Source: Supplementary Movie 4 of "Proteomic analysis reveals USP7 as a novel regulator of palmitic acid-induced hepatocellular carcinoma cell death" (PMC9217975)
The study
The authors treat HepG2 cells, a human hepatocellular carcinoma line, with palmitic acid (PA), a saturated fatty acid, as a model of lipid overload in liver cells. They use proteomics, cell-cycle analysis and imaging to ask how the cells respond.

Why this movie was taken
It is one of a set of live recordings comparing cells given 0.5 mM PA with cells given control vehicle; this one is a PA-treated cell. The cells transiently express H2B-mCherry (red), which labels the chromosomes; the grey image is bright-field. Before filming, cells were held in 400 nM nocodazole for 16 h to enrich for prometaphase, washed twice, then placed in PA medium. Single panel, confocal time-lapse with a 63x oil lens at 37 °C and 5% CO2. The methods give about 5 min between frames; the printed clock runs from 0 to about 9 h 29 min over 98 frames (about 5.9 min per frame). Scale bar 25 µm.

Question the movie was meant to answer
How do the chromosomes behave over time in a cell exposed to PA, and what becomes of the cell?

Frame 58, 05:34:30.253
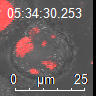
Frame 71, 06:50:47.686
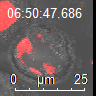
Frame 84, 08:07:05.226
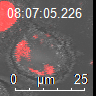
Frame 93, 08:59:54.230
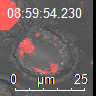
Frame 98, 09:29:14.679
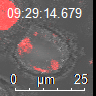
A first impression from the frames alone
Stray chromosomes become lodged in the organelle-rich cytoplasm and almost stop moving, as if caged by membranes. Seen: from about 7 h 14 min, two or three small H2B-mCherry pieces sit among bright-field granules outside the clear zone and barely move for over two hours. In the first five hours stray pieces moved by micrometres within tens of minutes. Known: in other human cells, misaligned chromosomes outside the spindle zone can be wrapped in endomembranes, which hinders their capture. Inference: this cell's strays may have crossed the zone boundary and been trapped. Saturated fatty acid is known to stress and remodel the ER, so palmitate could favour such trapping. That would give a palmitate-specific route to unaligned chromosomes that needs no direct spindle defect. General loss of energy or of microtubules would also reduce movement.

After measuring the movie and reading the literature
Stray chromosomes slow as the whole cell stills
In one palmitate-treated liver cancer cell, small chromosome pieces near the edge barely move for the last two hours, but the three large chromosome masses are just as still and the grainy cytoplasm also settles, so the movie gives no sign that strays are singled out and caged; why the cell goes quiet was not tested.

After nocodazole washout into palmitate, this HepG2 cell keeps a large chromosome mass to one side with smaller pieces elsewhere. The first reader proposed that late strays are lodged in organelle-rich cytoplasm, perhaps caged by membranes. Membranes, microtubules and energy state were not imaged, and the vehicle movie has no strays, so no cause can be tested here.

What is seen, in one cell: one upper piece is followed in every frame from 67 to 98, moving 0.46 um per half hour in frames 75-98, in granular texture. A second piece is fairly consistent; a third flickers. The contrast with earlier times is weaker than stated. Median half-hour displacement was 1.74 um at frames 15-26, but already 0.63 at 27-48; it rose to 1.53 at 49-66 and fell to 0.56. The second fast epoch accompanies a rearrangement of the cell interior that is not a rotation.

The caging inference fails on selectivity. In the same late frames three of three other chromatin bodies are no more mobile (0.26-0.37 um). Granule texture, measured without red pixels, re-stabilises from 0.07 to 0.49 after the rearrangement, and over 73 start frames it tracks chromatin motion (rho -0.56). Misregistered frames give about zero. One earlier piece crossed similarly granular cytoplasm at 2.5 um per half hour.

Several measurements limit this reading. Texture was as stable at frames 27-48 as at 75-86. Within the late window alone, texture and motion are not related. Texture in the clear centre rises too, and empty background has some correlation, though no higher late than early. Local granularity does go with slower motion overall and in frames 49-66, as caging would predict, but not late. So the firm claim is only that the late stillness is shared. A failing cell is an inference, helped by an irregular outline, falling chromosome signal and the authors' legend that the cell is preparing for death, but weakened by their report of over 80% viability at 18 h.

Other movies do not rescue caging: in Movie 2 one stray stays put, jittering, then merges with the segregating mass; Movie 3 gives no clean case.

Ensheathing of misaligned chromosomes is established elsewhere with membrane imaging and rescue (PMC9066052). My searches found no palmitate version, and this movie neither shows nor excludes one.

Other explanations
1) Endomembrane ensheathing of strays (PMC9066052), about 8% as the main cause of the stillness. For: strays outside a clear zone, and rho -0.43 at f49-66 between local granularity and motion. Against: 3 of 3 other bodies equally still; 1 earlier piece moved 2.5 um per 29 min through similarly granular texture. Not testable: no membrane marker, and bright-field granules are not ER.
2) Cytoplasm-wide crowding or stiffening without chromosome wrapping, about 20%. Fits the texture data; cannot be separated from energy or microtubule loss. Nothing here ties it to palmitate.
3) Measurement limits as sole cause (threshold, single plane, bleaching, bulk quiet after rearrangement), about 12%. They explain the flicker of pieces two and three, not the gap-free f67-98 track.
Upstream causes not separable: palmitate, 16 h nocodazole, 9.5 h of light.

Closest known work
Nearest, opened in passages: PMC9066052. Misaligned chromosomes outside the exclusion zone are ensheathed by endomembranes, delaying mitosis and promoting micronuclei; it cites Merta et al. 2021 (not opened) that excess ER slows chromosome motions. Same: strays outside a clear zone. Different: it had membrane imaging, EM and rescue; here only H2B and bright-field, and stillness is not confined to strays. What is left as new from this movie: nothing demonstrated; a palmitate-ER route would be new but has no positive evidence here.
PMC8508806 (opened in passages): in T cells myosin II inhibition stabilised organelle features and ATP depletion gave a similar effect on spatial inhomogeneity; a related kind of stilling, not mitotic and not palmitate. PMC10620154 (opened in passages): strong light prolongs mitosis and delays alignment in RPE1, without cell death there. PMC10690229 (not opened, abstract): CTDNEP1-NEP1R1 restricts ER expansion. My searches found no paper joining palmitate to chromosome trapping.

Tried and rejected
Rotation as the cause of earlier mobility: registration gave only about 2 degrees cumulative; the f49-66 change is non-rigid. Drift: corrected by bright-field registration. A steady one-way rise of texture stability over the whole movie: rejected by my own numbers, since f27-48 equals f75-86. First background control for texture (about 0.93) was invalid because high-pass filtering picked up the black right border; redone away from it. First component list caught clock and scale-bar text; rows outside 26-76 were then masked. Movie 2 as proof of recapture by congression: rejected, because the segregating mass came down onto the stray.

